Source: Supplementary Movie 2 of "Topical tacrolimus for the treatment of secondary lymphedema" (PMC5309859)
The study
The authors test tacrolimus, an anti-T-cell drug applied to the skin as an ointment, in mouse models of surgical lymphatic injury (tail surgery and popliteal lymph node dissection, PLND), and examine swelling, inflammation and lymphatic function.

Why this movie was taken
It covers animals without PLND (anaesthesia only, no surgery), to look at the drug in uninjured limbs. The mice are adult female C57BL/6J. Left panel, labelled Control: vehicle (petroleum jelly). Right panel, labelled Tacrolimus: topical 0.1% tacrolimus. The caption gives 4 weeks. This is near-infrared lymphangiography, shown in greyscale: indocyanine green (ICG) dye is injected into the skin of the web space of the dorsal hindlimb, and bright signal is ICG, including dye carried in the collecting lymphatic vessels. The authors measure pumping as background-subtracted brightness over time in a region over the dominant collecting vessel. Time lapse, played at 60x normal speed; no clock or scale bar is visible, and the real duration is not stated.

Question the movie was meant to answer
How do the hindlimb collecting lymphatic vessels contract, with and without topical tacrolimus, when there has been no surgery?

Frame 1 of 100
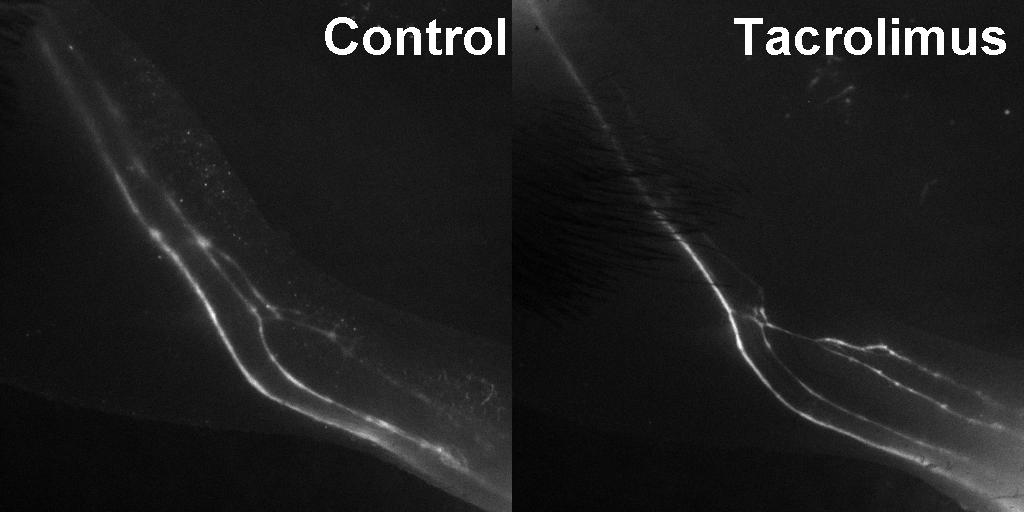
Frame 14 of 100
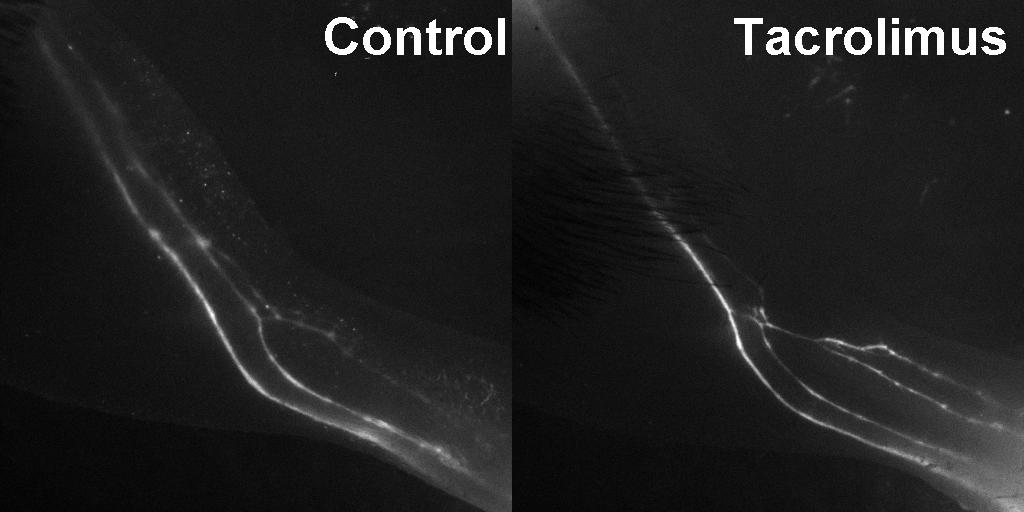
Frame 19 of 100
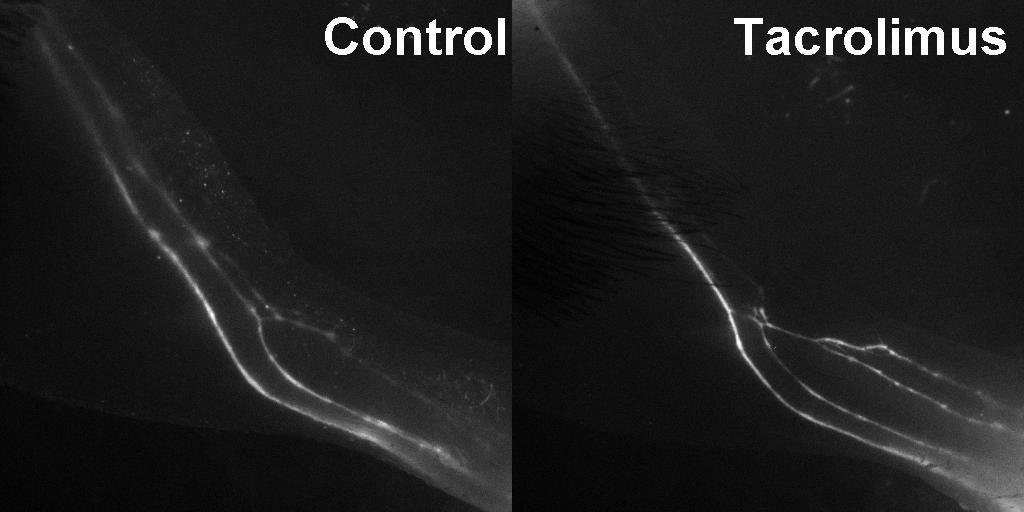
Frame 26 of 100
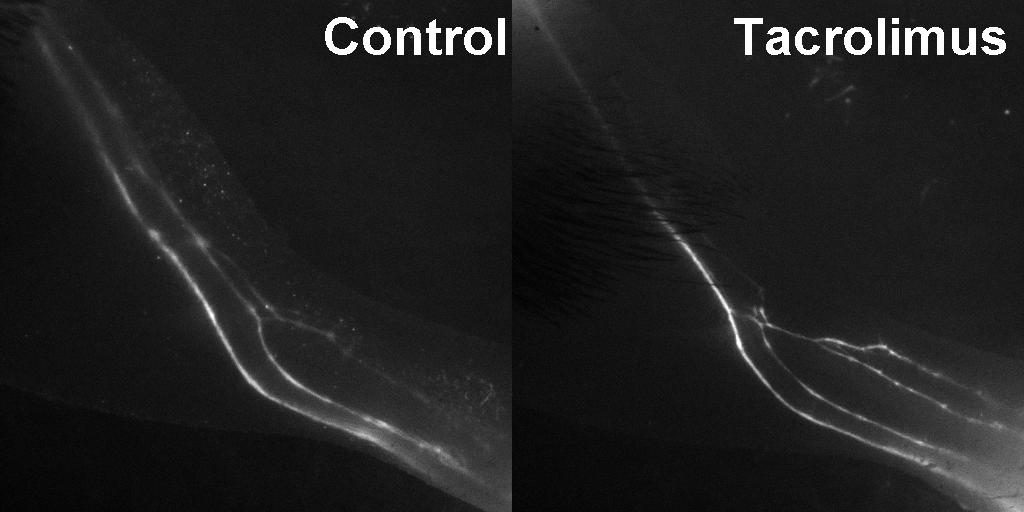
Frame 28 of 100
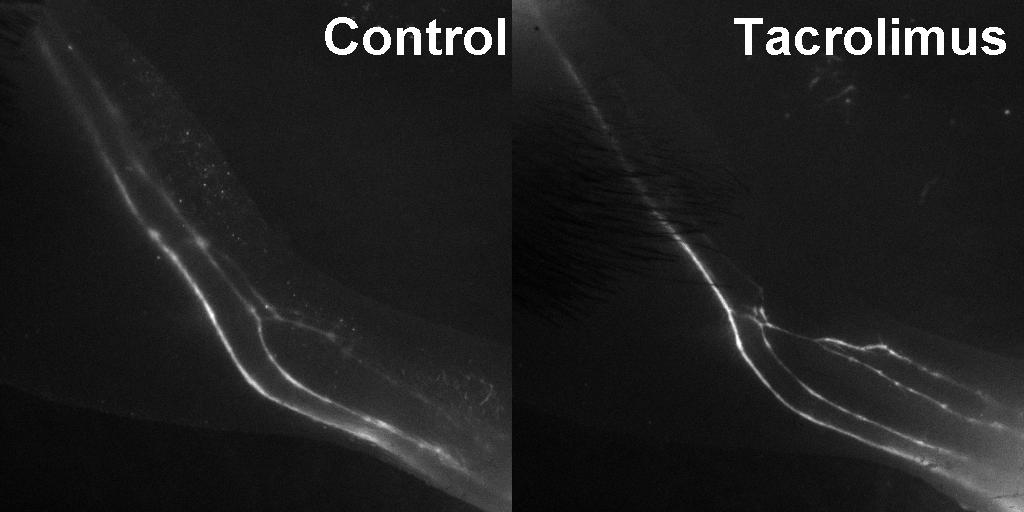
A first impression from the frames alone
A collector in an uninjured limb loads with dye backwards, toward the foot. Seen: the thin collector starts dim away from the cluster. A dye-rich front moves from the cluster toward the foot, reaching the foot end of the visible course by about frame 32, and then holds. At frames 11, 16, 24 and 35 the stretch beside the cluster empties as the next stretch toward the foot gains dye. Known: one-way valves should direct lymph away from the foot, although some backflow through open valves has been reported. Inference: contractions of the branch unit push lymph through open, leaky or absent valves, so this vessel acts as an overflow reservoir or retrograde shunt. Alternatives are slow distension of a vessel that already holds dilute dye, or a cross-connection that normally carries flow this way. Nothing links it to the drug.

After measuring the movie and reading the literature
A healthy leg lymph vessel fills backwards
In one unoperated mouse leg (1 of the 2 in this movie), dye filled a lymph vessel from the ankle towards the foot, against the expected direction of lymph flow; whether its valves leaked was not tested.

Lymph collectors should carry lymph from foot to body, with valves to hold it there. In one of the two unoperated limbs of Movie 2, the tacrolimus-treated one, one collector fills the other way. This is a single event, and three things could not be tested: the valves, the vessel's usual direction, and any drug effect.

What is seen: a kymograph along the thin vessel beside the main collector shows a sharp bright front at 85-100 px from the branch cluster at frames 3-6. It reaches the last clearly visible point near the foot at frames 32-34, and the vessel then stays bright. Position and arrival time are almost perfectly ordered in 35 bins (Spearman 0.997, 6.4 px per frame); signal about doubles and width does not change measurably. The other three vessels of the limb show no such step (1 of 158 bins). The front did not rise from the foot and was not simultaneous. Its departure from the cluster was not recorded; it had already left.

The driver is only partly visible. Of seven abrupt dips in the first 60 px, five coincide with swelling of the next stretch toward the foot; one is weak and one, at the first frame, goes the other way. The correlation is -0.64, stronger than any of 35 time shifts. But the front also moves between strokes, only two of four dips clearly sped it up, it partly fell back after two of them, and the far stretch did not respond. The cluster dims with the dips, so some lymph may also go proximally.

Leaky, open or absent valves are an inference. A link that normally runs this way remains possible; the long course to the foot, like second collectors in other limbs, makes it less likely. Reversed playback is unlikely: two of three traces fall fast and refill slowly; the third is not significant. 'Reservoir' and 'shunt' are not shown.

It was not seen in the control limb, where the matching vessel was already bright, or in either limb of the surgery movie.

The paper uses the movie for contraction frequency; its 'backflow' is dye in skin after surgery, and Suppl. Fig. 7 gives no direction. The nearest paper opened found brief backflow in 5 of 37 mouse hindlimb measurements, but no net distal flow (PMC4932526). Retrograde flow after node removal (PMC4149501) and a reverse loop in one healthy human limb (PMC13017491) are known. What remains is a sustained retrograde filling of about 4 mm in one unoperated mouse limb.

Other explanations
1) A cross-connection or loop that normally runs this way: not excluded, about 0.3. For: one healthy human limb had a looped vessel with flow toward the foot (PMC13017491). Against: long parallel course to the foot, like the second collector in the control limb and in the other tacrolimus limb of Suppl. Fig. 7; no connection to the main vessel lit up when the front arrived, though injection glow could hide one.
2) Slow distension of a vessel already holding dilute dye: about 0.06. For: the vessel is faintly visible before the front. Against: sharp ordered front, unchanged FWHM; but the width is near the resolution limit.
3) Reversed playback (wash-out toward the body): about 0.03. Against: fast fall and slower refill in 15-30 and 0-60 px (skew -1.47, -1.18, sign-shuffle p < 0.001); the same test on the upper branch is not significant (-0.83, p = 0.25). Foot and cluster brightness rise with time.
4) Lighting, focus, drift: about 0.01; neighbouring vessels show no front.
5) Injection pressure or handling as the driver: cannot be tested; would change the cause, not the direction.
6) Drug effect: no evidence, one limb.

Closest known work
NEAREST: PMC4932526 (opened), Doppler OCT of mouse hindlimb lymph flow: transient backflow in 5 of 37 pulsatile measurements, but 'no animals showed a net lymph flow distally'. Same: backflow in a mouse hindlimb collector. Left as new: net distal filling over about 30 frames and about 4 mm, in one limb.
PMC13017491 (opened), ICG in 32 healthy human limbs: one vessel looped toward the foot with reverse flow, then merged with another. Differs: human, a visible loop.
PMC4149501 (opened): retrograde flow in conducting vessels of mouse hindlimb 2 days after popliteal node removal. Differs: obstruction.
PMC3744037 (opened): dominant and later-filling non-dominant collectors in rat tail; no retrograde filling in passages read.
PMC8931217 (opened): valve back-leak in isolated vessels. PMC4785392 (opened): valve action seen in flank collector. PMC12714131 (opened): pressures; nothing on backflow in passages. PMC5935665 (opened), PMC8668128 (opened, no match): limb maps. Abstract only: PMC6650476 (valves open at rest can allow some backflow), PMC12897603 (reverse flow in human lymphedema).

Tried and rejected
Reverse playback (fall/refill asymmetry in 2 of 3 traces). Drift, lighting and repeated frames. Front moving only with contractions: rejected. Outflow from the foot end into the main vessel: no local step. Front in the control limb: 15 of 71 and 28 of 88 bins pass a loose step test over 100 frames, but the kymographs show slow trends with drift up to 2 px, not a travelling front. Movie 1: slow overall rise, no front. Width of the two most distal segments: script error, not used. A drug link: no evidence.

